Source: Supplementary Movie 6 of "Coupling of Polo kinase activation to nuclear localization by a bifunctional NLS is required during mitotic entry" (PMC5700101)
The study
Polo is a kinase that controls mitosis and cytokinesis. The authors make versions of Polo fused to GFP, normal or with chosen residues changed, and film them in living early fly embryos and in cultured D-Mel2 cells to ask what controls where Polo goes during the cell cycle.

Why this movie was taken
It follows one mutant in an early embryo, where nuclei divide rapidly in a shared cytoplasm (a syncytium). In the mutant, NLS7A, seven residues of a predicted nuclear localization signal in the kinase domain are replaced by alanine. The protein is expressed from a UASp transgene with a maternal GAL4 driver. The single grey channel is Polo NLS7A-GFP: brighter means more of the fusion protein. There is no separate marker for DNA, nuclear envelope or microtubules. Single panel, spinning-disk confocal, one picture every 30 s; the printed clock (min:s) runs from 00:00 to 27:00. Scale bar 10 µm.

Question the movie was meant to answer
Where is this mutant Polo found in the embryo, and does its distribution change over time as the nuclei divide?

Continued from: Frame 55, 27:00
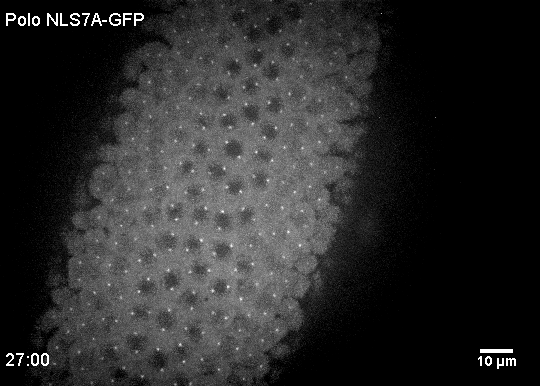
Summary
The embryo's nuclei share one cytoplasm and divide in waves, probably driven by Cdk1. Mutant Polo changes partners as each nucleus passes through mitosis. At 00:00 it fills the cytoplasm and marks centrosomes but is excluded from nuclei. The centrosomal dots fade, and from 02:00 to 03:30 a wave of apparent envelope failure lets Polo enter and become enriched throughout the spindle regions. Spindles then elongate with diffuse Polo-rich caps but no kinetochore dots or sharp polar dots. Between 05:30 and 06:30 Polo moves to central spindles and regains compact centrosomal dots, probably as Cdk1 activity falls. Daughter nuclei exclude it again from about 07:00, and the midzones are gone by 08:30. During interphase the nuclei swell, centrosomes separate around them and surface domes rise, probably over actin caps. A second mitosis repeats the sequence: entry from 14:30 to 16:30, midzone docking from 18:30 to 19:30, exclusion from 20:00 to 21:00. The movie ends at 27:00 in another interphase, with nuclei smaller and more crowded, probably cycle 13.

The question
The movie answers this clearly for the main sites. In interphase the mutant is cytoplasmic and centrosomal, and nuclei stay dark (00:00, 10:30, 27:00), for about 7 min in the one complete interphase. It fills nuclear regions only as envelopes apparently fail (02:00-03:30, 14:30-16:30), then occupies spindle regions with diffuse polar caps, and finally central spindles (06:00-06:30, 18:30-19:30). The distribution therefore changes cyclically, twice. The study's wild-type movie supplies the contrast: there nuclei are brighter than cytoplasm from telophase to breakdown, kinetochores stand out as dots in early mitosis and centrosomal dots stay sharp throughout. Loss of import through the mutation is thus the likely explanation, with weaker kinetochore and mitotic centrosome binding. An envelope marker would be needed to prove that envelopes were closed, and the mutant embryo's higher cytoplasmic signal and noisier recording could hide weak binding. Division continues, but endogenous Polo may support it, so the mutant's own function is untested.

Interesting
1. Centrosomal Polo dots dim and blur into haze before neighbouring nuclei open, in both cycles, and return as dots in anaphase or telophase. Centrosomal Polo normally falls before breakdown (PMC9156973), but wild-type dots stay sharp, so the mutant may lose the centrosome core and spread around it. The fading is fairly sure, the cause is not; wild-type and mutant embryos matched for expression, with a centrosomin marker and z-stacks, would test it.

2. After breakdown, Polo exceeds cytoplasmic levels across a rimmed zone about 9 µm wide, larger than the 6 µm dark nucleus. Remnant membranes and binding partners may concentrate it around the spindle, or dark discs may understate nuclear size, since wild-type nuclei are about 9 µm wide before breakdown. The enrichment is certain, the mechanism a guess. Membrane and tubulin markers, FRAP, and brief cold or colchicine treatment would separate microtubule binding from confinement.

3. Mitotic exit follows entry in the same order and at a similar pace, about 1-1.5 µm/s, and the second entry wave is slower than the first, as reported elsewhere (PMC3813724). As exit passes, the nuclear array flows toward the first-opened end, about 20 µm in the first division and 37 µm in the second, then springs back, largely in the first but only partly in the second. The timing and flow are fairly sure, the cause, perhaps Cdk1-controlled cortical contraction, is not. A Cdk1 biosensor filmed with myosin, plus Rho-kinase inhibition, would test the link.

